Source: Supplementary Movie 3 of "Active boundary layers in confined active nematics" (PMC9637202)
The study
The authors make a cell-free, two-dimensional active fluid from bundled microtubules (bovine brain tubulin) driven by clusters of Drosophila kinesin-1 motors and ATP, at a water/oil interface. They confine it laterally with 3D-printed polymer walls, along which the filaments tend to align, and study how the walls affect the fluid's order and flow. Defects are points where filament alignment is undefined: comet-like ones carry charge +1/2, trefoil-like ones -1/2.

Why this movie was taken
It maps topological charge in one circular pool. The greyscale texture is confocal fluorescence of the microtubules (3% of tubulin labelled with Alexa 647). The colour overlay is not a dye: it is local charge density computed from the filament orientation in each image (colour bar, per µm²; red positive, green near zero, blue negative). Single panel; black is outside the analysed pool. The printed clock runs from 0.0 to 25.0, unit not shown, probably seconds; 51 frames. No scale bar; pool diameter not stated for this movie.

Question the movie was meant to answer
Where in the pool is positive and negative topological charge found, and how do its distribution and total behave over time?

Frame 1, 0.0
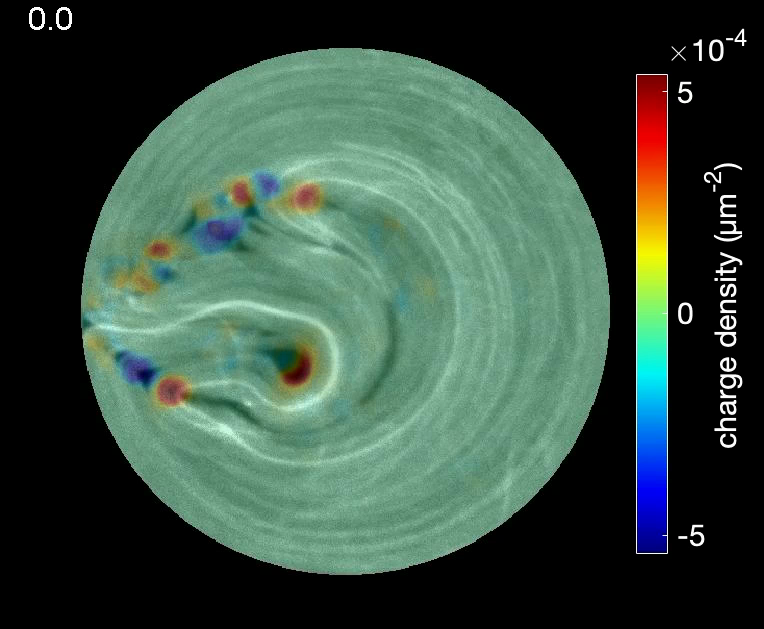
This is a cell-free active nematic. Kinesin-1 clusters bridge neighbouring microtubules and, burning ATP, slide antiparallel ones apart, so bundles lengthen. In such extensile fluids, aligned bundles are known to buckle and tear, creating +1/2 and -1/2 defects in pairs; the +1/2 propels itself head-first, while the -1/2 has no self-propulsion and is carried by flow. If filaments lay along the wall everywhere, topology would fix the net charge inside at +1, about two more +1/2 than -1/2 defects. The charge map tests where that charge sits and whether the balance holds.

The order is now strongly lopsided. Through most of the pool, microtubules form arcs parallel to the wall, with charge near zero. In one sector, a bright bundle instead leaves the wall steeply and folds into a hairpin around the strongest positive spot, probably a +1/2 defect heading inward with a filament-poor void in its wake. Positive and negative spots neighbour one another along dark, microtubule-depleted cracks on both flanks of this inward tongue, as expected where the nematic has torn into pairs. A strong negative patch lies near the wall beside the bundle's base, suggesting that wall alignment has failed locally. Direction of motion and net charge cannot be judged from this frame alone.

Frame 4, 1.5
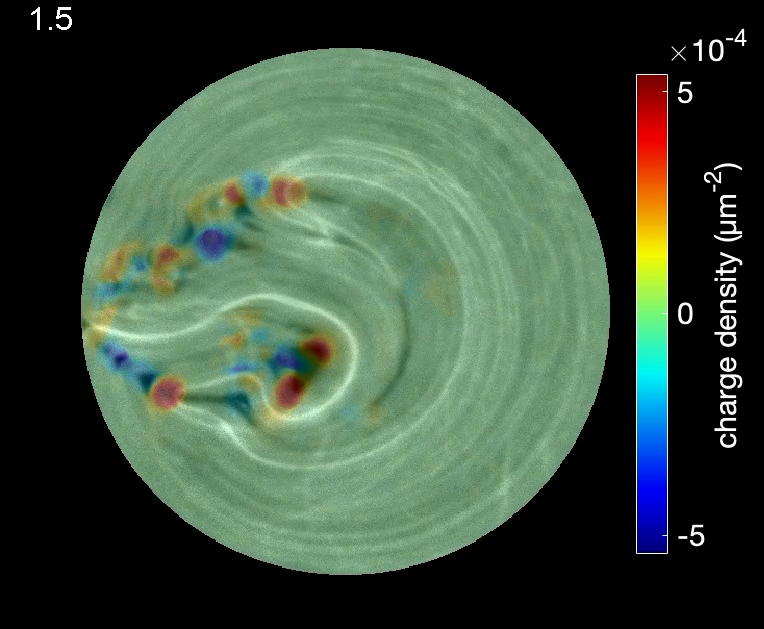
The hairpin is extending inward, confirming the suspected heading: its bend advances and pushes the arcs and the dark crack ahead of it toward the opposite wall. Kinesin sliding probably lengthens the bundle, and the bend relieves that extension. The filament-poor void behind the head widens, and the single positive spot there becomes two, with negative charge appearing in the wake between and behind them. That could be a new ±1/2 pair beside the original +1/2, which would leave the local total unchanged. Equally, one broad defect core may be spreading its charge around the void's rim, where few filaments define orientation.

On the flank farther from the hairpin head, the leading positive shifts the other way, back toward the disordered wall sector, by about 3% of the pool diameter. A dark crack trails on its inner side, consistent with head-first +1/2 motion, and it closes on its negative neighbour without either vanishing. The near-flank positive hardly moves. Ahead of the head, a plus and a minus flare beside the dark crack at 1.0 and are almost gone by 1.5, a flicker of orientation rather than a lasting pair. Otherwise charge stays in this sector.

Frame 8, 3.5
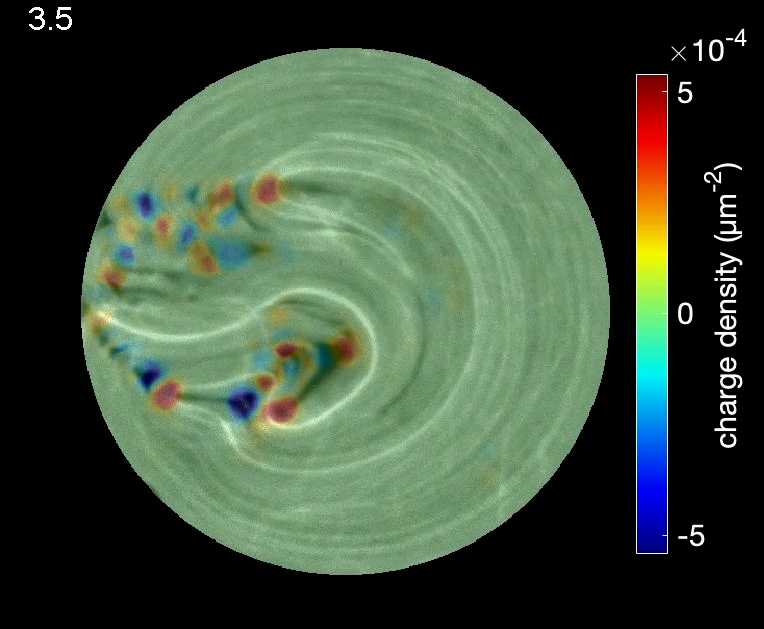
The wall layer is failing at a second site. From 2.0 a filament-poor notch opens at the wall on the far flank, about 25° along the wall from the main bundle's root, and creeps toward that root with negative charge on its inner side. Filaments turn away from the wall there, so it is probably a new wall-bound -1/2 defect; the mosaic of small alternating spots between notch and root, which replaces the strong negative, fits filaments being pulled off the wall and reoriented.

The hairpin keeps growing inward, pushing its bright bend and the arcs ahead of it, probably because kinesin is still lengthening the bundle. The void behind the bend stretches with it, and the two positive spots, now at its opposite ends, move well apart. Two real +1/2 defects are therefore more likely, though the shifting weaker charge between them may still be the sparse core's poorly defined orientation.

On the near flank, a compact negative spot has sharpened where the dark crack meets the hairpin, while a positive spot holds at the crack's other end: the signature of a tear with a ±1/2 pair at its ends. On the far flank, the leading positive still advances but outlasts its fading negative neighbour, so this is not simple pair annihilation.

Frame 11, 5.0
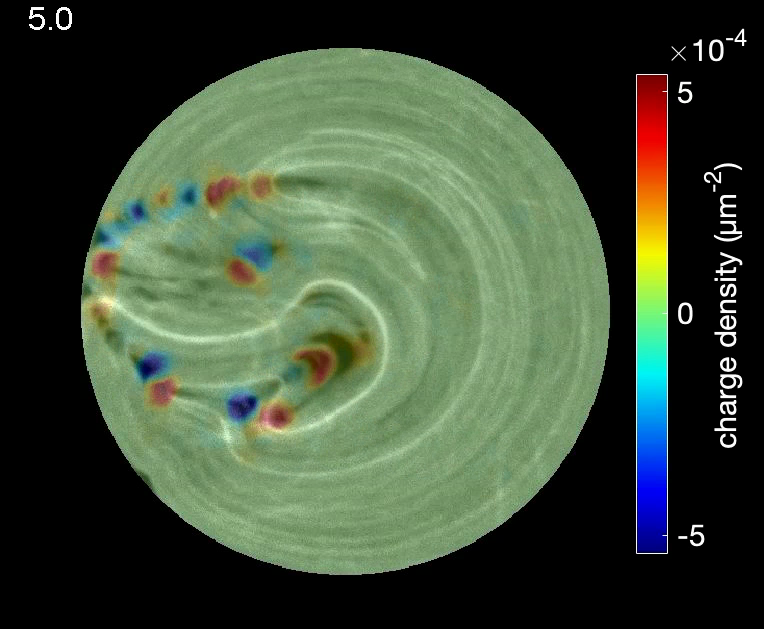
The tongue's microtubules are realigning. Most of the far-flank mosaic fades, with small plus and minus spots disappearing together. That fits pair annihilation, though some were probably spurious charge from poorly resolved orientation. What remains is largely an alternating row along the seam where inward-running filaments meet wall-parallel arcs, a mismatch that flow has probably sheared into a line. The row now starts at the far-flank wall notch, which keeps sliding toward the main root at nearly 3° per clock unit. Filaments from both wall sites run inward side by side, and a positive spot sits between them at the wall, as expected between two wall-bound -1/2 defects.

The hairpin still advances, bulging at its shoulder. Behind its bend, the leading positive spot fades while charge gathers into a crescent on the void's rear rim, where filaments curve round into the gap. The leading spot was therefore probably part of one broad +1/2 core; the compact positive toward the near flank persists and looks like a separate defect.

Near-flank plus–minus neighbours stay almost fixed, without annihilating. Charge thus condenses onto tongue edges, void and wall sites, not the ordered arcs.

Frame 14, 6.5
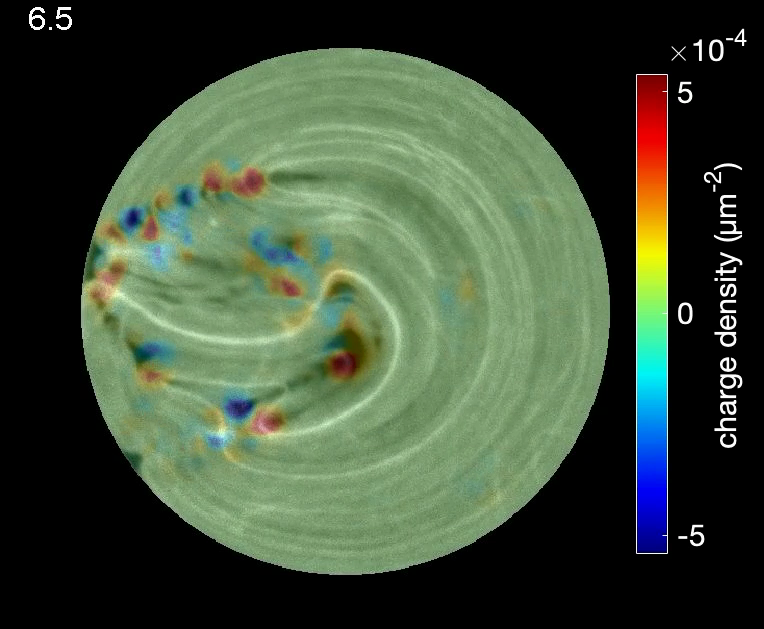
The hairpin bundle is now buckling as well as advancing: its shoulder sharpens into a tighter bend with a filament-poor pocket beneath, probably because kinesin lengthens the bundle faster than the arcs ahead yield. Behind the main bend, the charge crescent condenses into one compact positive spot that moves inward with the narrowing void. This supports a single +1/2 core, its position better defined as filaments close in.

The wall sites are converging on the far flank. Notch and main root, the latter drifting to meet it, are now only about 5° of wall apart, with positive charge squeezed between them. Small plus and minus spots reappear beside the seam there, so the tongue's realignment was incomplete. On the near flank, the wall layer fails too: a new filament-poor notch opens at the wall from about 5.5, some 40–50° from the root, and starts toward it, probably another wall -1/2 defect.

Within the tongue, the ± pair is carried toward the shoulder; its negative smears out, so filament orientation there is being distorted rather than healed. The near-flank pair closest to the wall weakens in both signs as its positive shifts toward the root, which could be the start of annihilation. The pair farther in persists.

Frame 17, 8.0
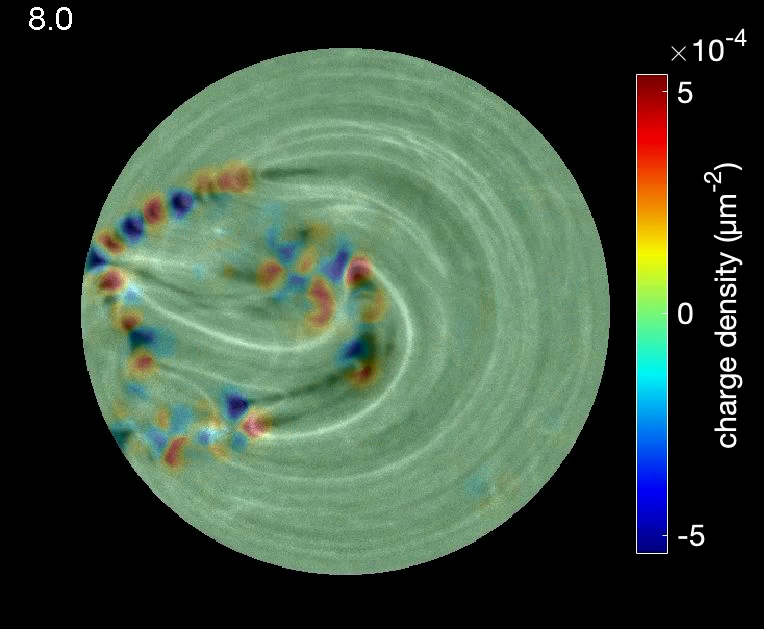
Two wall defects merge in this interval. The far-flank notch and the drifting main root meet at about 7.0, leaving one larger filament-poor wedge with strong negative charge at the wall and a positive just inside it. If both sites carry -1/2, they can become one only by absorbing a bulk +1/2, which the squeezed positive could supply; another movie of this study shows that recombination at a flat wall. Here the positive is still present, so absorption is incomplete. The far-flank seam leading from this wedge sharpens into a regular plus–minus chain.

The buckled shoulder is becoming a defect itself. Its fold carries a growing positive spot, consistent with a new +1/2 core, while compact negative charge condenses beside it where the tongue's filaments meet the steep bundle. Behind the main bend, the void narrows and its positive shrinks while a negative strengthens against it, so my single-core reading there was too simple.

On the near flank, the pair by the wall strengthens again and gains a second positive, so it was not annihilating, and small spots of both signs emerge between it and the advancing near-wall notch. Integrated over the map, both signs have grown by roughly 40–50% since 5.0, much more than their difference: charge is made in balance. The opposite arcs stay nearly charge-free.

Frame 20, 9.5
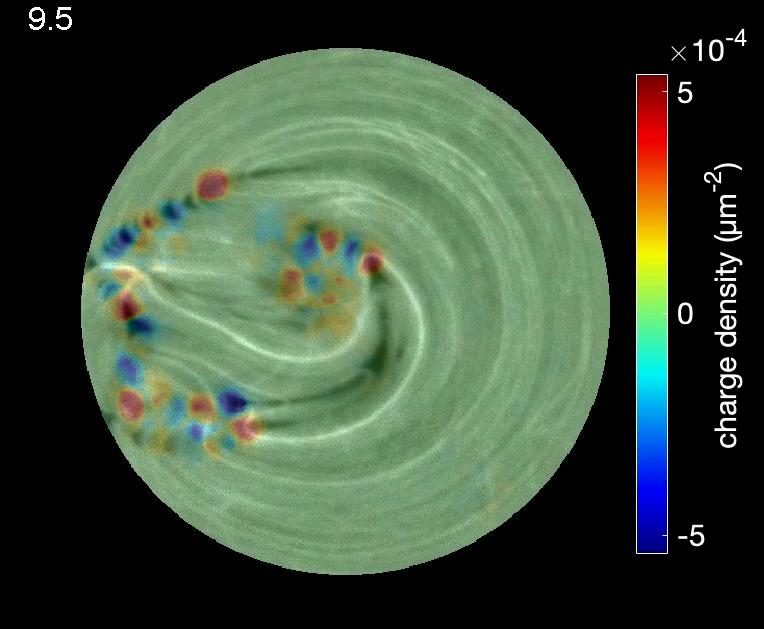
The void behind the main bend has healed in orientation without refilling: its plus and minus spots fade together until almost none remain, though the filament-poor gap persists as a curved crack. That looks like pair annihilation, or loss of spurious charge as filaments align along both rims. Either way, my reading of a lasting +1/2 core there no longer holds. The hairpin's head charge now sits at the shoulder fold, where a compact positive advances with the bend, probably driven by kinesin extension.

At the merged wall site, the positive just inside the wedge fades away and the wedge shrinks, as absorption of a +1/2 by joining wall defects would leave it. Just along the crack below the root, another positive strengthens beside a filament-poor void. Inside the tongue, the large positive crescent breaks up and fades, leaving an alternating row that leads to the shoulder.

Along the far-flank seam, the leading positive condenses from two lobes into one and moves toward the wall, lengthening the dark crack behind it, as a +1/2 should. On the near flank, the wall notch slides steadily toward the root, now about 35° of wall away, while the mosaic between it and the long crack's stationary pair strengthens in both signs, as filaments peeling off the wall would produce.

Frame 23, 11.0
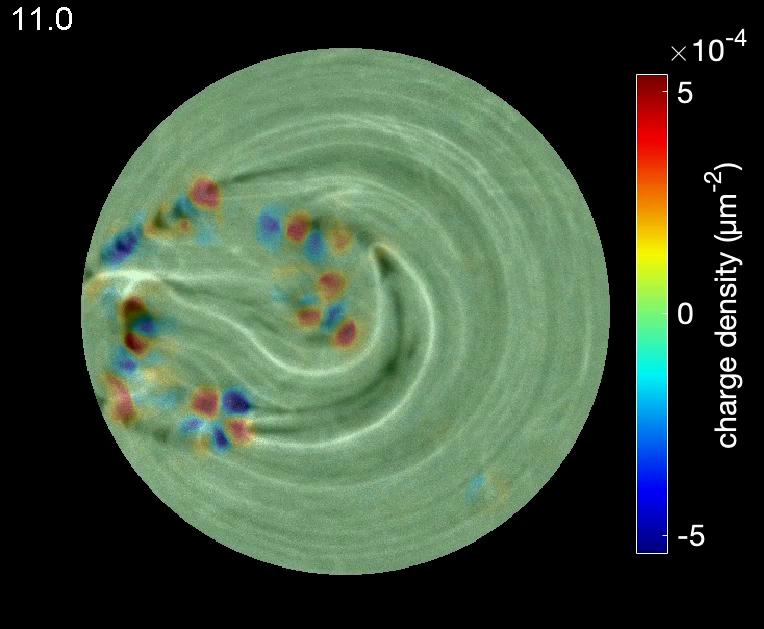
The shoulder fold loses its charge while staying sharply bent: its positive shrinks steadily and the negative beside it fades in step. That resembles a ±1/2 pair annihilating, but a bright cusp over a filament-poor pocket remains, so the core may simply have narrowed below what the orientation analysis resolves. Either way, my placing of the hairpin's head charge at this fold did not last. The bundle still extends, its main bend advancing and its stem bowing further, probably under kinesin-driven buckling.

Inside the tongue, diffuse charge condenses into compact alternating spots, notably a plus-minus-plus cluster lining the concave side of the bend, as if filaments there were tearing into discrete defects.

The far-flank positive creeps wallward as the chain ahead of it weakens. Near-flank charge consolidates into a four-spot alternating cluster while the surrounding mosaic thins. By the bundle's base, a second positive appears abruptly, too recently to call a new defect. The opposite arcs hold only one faint pair.

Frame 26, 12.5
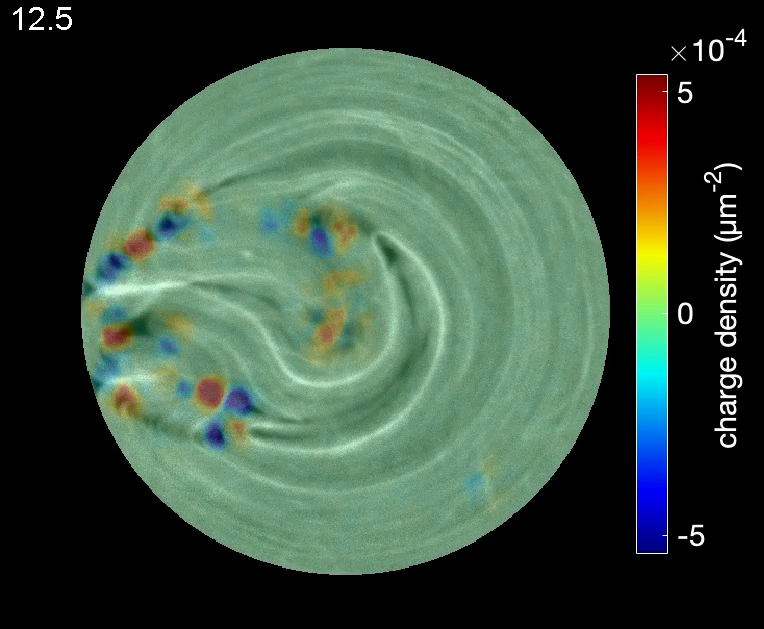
The tongue's interior is reorganising around its own bend. The plus-minus-plus cluster I read as a tear breaks up: its negative fades while the positives weaken and merge into one diffuse streak at the bend's centre of curvature. Partial annihilation could leave a net-positive remainder there, and because the filaments curve around it, this is a better candidate for the hairpin's broad +1/2 core than the shoulder fold. The bundle still lengthens, its main bend advancing and its stem bowing deeper.

The near-wall site has now grown its own bright bundle root, so two roots face each other across a short stretch of wall. Beside the main one, the two positives joined by a void collapse into one, so the second was not a lasting defect. The survivor moves toward the wall between the roots with a filament-poor wake behind it, as a head-first +1/2 should, while the main bundle's hooked root straightens.

On the far flank, the leading positive disperses, but a new one sharpens between two negatives, restoring the alternating chain. The near-flank cluster stays nearly stationary, although its inner positive weakens.

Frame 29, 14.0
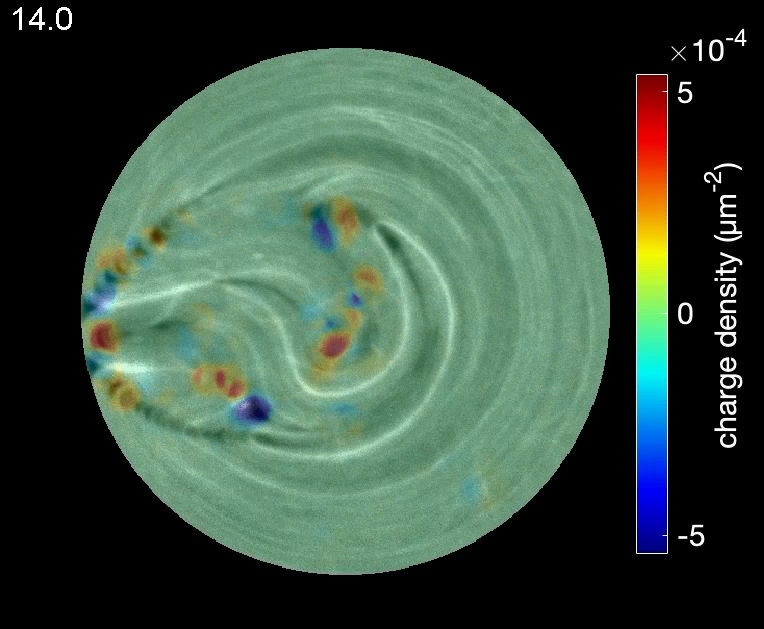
Opposite charges are now cancelling in pairs, simplifying the pattern. In the near-flank cluster, the outer plus and minus fade together and disappear, and the long crack beside them becomes continuous with the dark line running to the wall. This fits annihilation: filaments along the two rims now run parallel, so orientation heals although the gap stays microtubule-poor. The surviving negative strengthens and drifts inward, probably carried by flow, while its positive partner smears into a lobed streak. By the shoulder, one plus and a weak minus also fade, leaving a single pair.

Inside the main bend, the diffuse streak condenses into a compact positive that shifts with the advancing bend, strengthening the case for a hairpin +1/2 core, though small alternating spots beside it leave this uncertain.

The positive at the bundle's base has nearly reached the wall, its wake thinning behind it, between negatives where bundles meet the wall steeply. The far-flank chain also shifts wallward and breaks into smaller spots. The ordered arcs stay almost charge-free.

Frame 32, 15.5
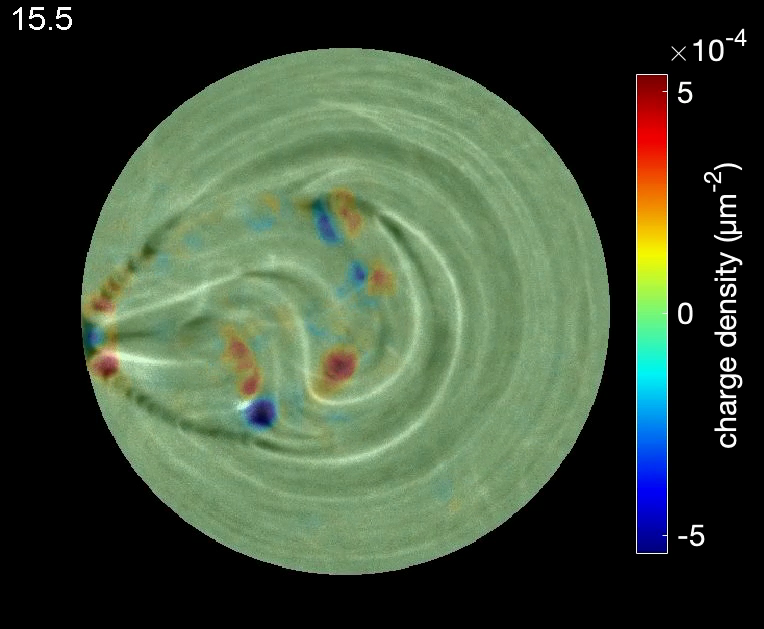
Two wall defects have now become one. The bundle roots, each meeting the wall at a negative site, slide together along it until only a few degrees separate them, and the positive that ran into the wall is caught in the narrowing gap. It holds there, then disappears in the last step: minus, plus, minus at the wall becomes a single negative over one filament-poor wedge. Two -1/2 wall defects absorbing a +1/2 would leave exactly one -1/2, with the total unchanged, and another movie of this study shows that sequence at a flat wall; truncated orientation data at the pool's edge keeps the reading probable rather than certain. The positives flanking the negative sit in the two seams and are not part of it.

The far-flank chain loses most of its charge as the crack straightens toward the wall, so orientation is healing along the seam. Inside the main bend, the positive becomes round and compact, follows the advancing turn, and most of its small alternating neighbours fade; the hairpin +1/2 core is now convincing.

The near-flank positive moves inward but stays lobed, while its negative partner drifts slightly and persists. Total charge of each sign is now at its lowest so far, yet the excess of positive survives.

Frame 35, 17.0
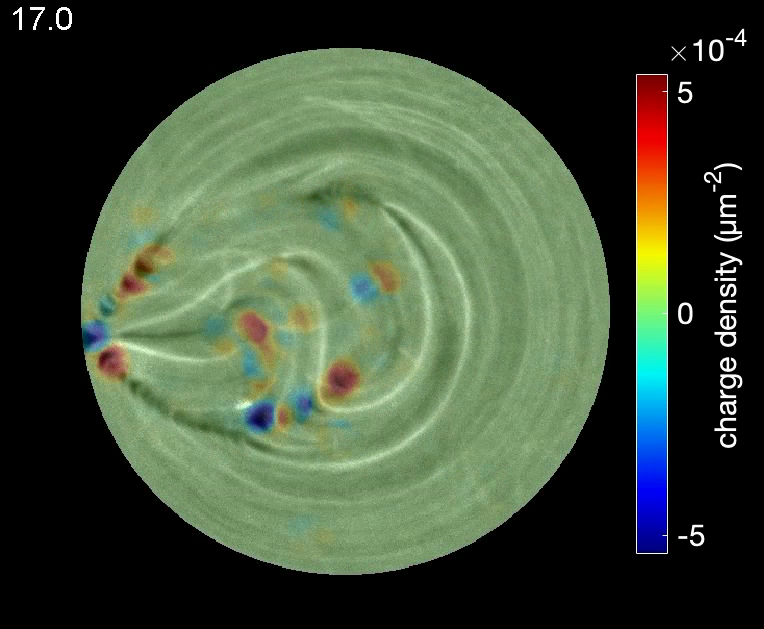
With the roots fused, one strong wall defect remains. The bundle roots pinch to a point, the wedge deepens at 16.0–16.5 with intense negative charge filling it, then closes again. The positives that flanked it lie in the two seams. The far-flank one leaves the wall site, travelling inward along its seam with a new negative behind it, which looks like a +1/2 peeling off as kinesin pulls filaments apart, though its second lobe may be poorly resolved orientation in the crack. Charge thus returns to this seam soon after it had emptied.

The near-flank positive also escapes its stationary negative, condensing to a main spot as it moves into the curl under the stem's upper bend, probably by self-propulsion. Between that negative and the main bend, a plus and a minus emerge together and sharpen, consistent with a new ±1/2 pair torn where the advancing turn compresses its neighbours.

Conversely, the pair beside the dark pocket at the seam's inner end fades in both signs, as annihilation would. The hairpin +1/2 core keeps following its bend.

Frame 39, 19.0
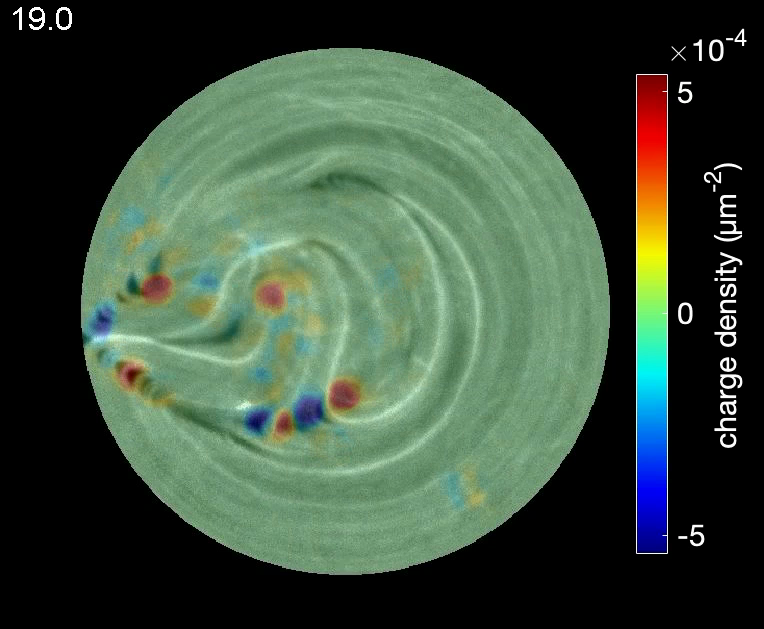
Charge is condensing into a few compact defects. In the curl under the stem's upper bend, the near-flank positive breaks into a brief cluster of both signs, then resolves into one round spot farther inward. Pair cancellation could leave that single +1/2, with a filament-poor void deepening in its wake as the stem buckles more steeply, probably under kinesin extension.

The two far-flank lobes likewise merge into one positive, so they were probably one core. It moves inward with dark gaps on its wall side, while the positive on the root's other side leaves along its crack. The wall negative stays near the root.

Beside the main bend, the recently torn pair persists and strengthens, supporting real nucleation; the shoulder pair fades in both signs, as annihilation would.

Five strong positives and three strong negatives now stand out, two more plus than minus: suggestive of net +1 if each carries ½, though weaker charge is uncounted.

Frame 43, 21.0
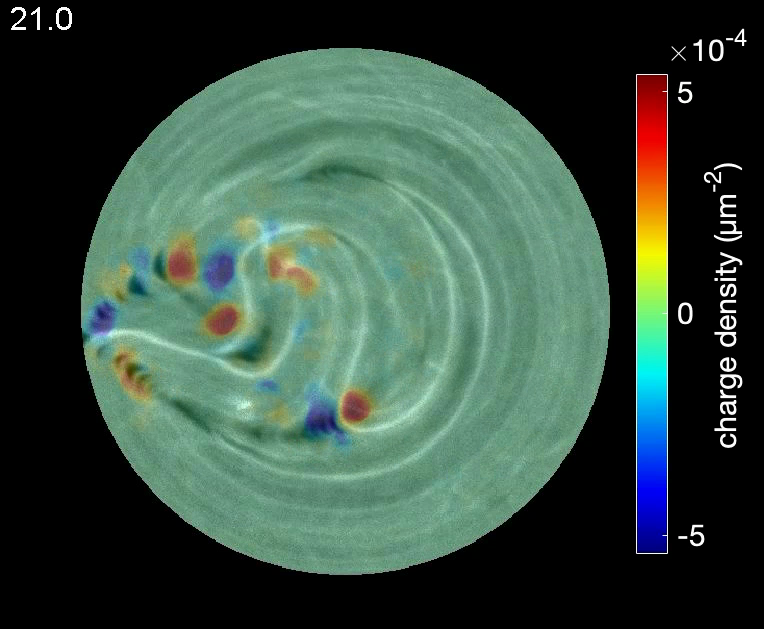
The fluid now makes and loses defects in pairs while its overall balance seems to hold. Where the stem doubles back, weak charge of both signs sharpens abruptly beside the filament-poor pocket, and from 19.5 to 21.0 the positive and negative nearly double their spacing, from about 5% to 9% of the pool diameter. Steady separation supports a real ±1/2 pair, probably torn open as kinesin-driven extension buckles the bundle beyond what its neighbours can follow.

Meanwhile, the long-lived near-flank negative cancels with the positive of the pair torn earlier beside the main bend: both fade together, while that pair's negative stays beside the hairpin core. Charge has thus moved inward by partner exchange rather than by transport of one defect. A second small plus and minus flare just above them around 20.0 and fade too.

The far-flank positive keeps travelling inward, while the one across the root, after leaving the wall, stalls and weakens in its crack. The curl positive again smears into lobes. Counting those two, five positives and three negatives remain, again consistent with net +1.

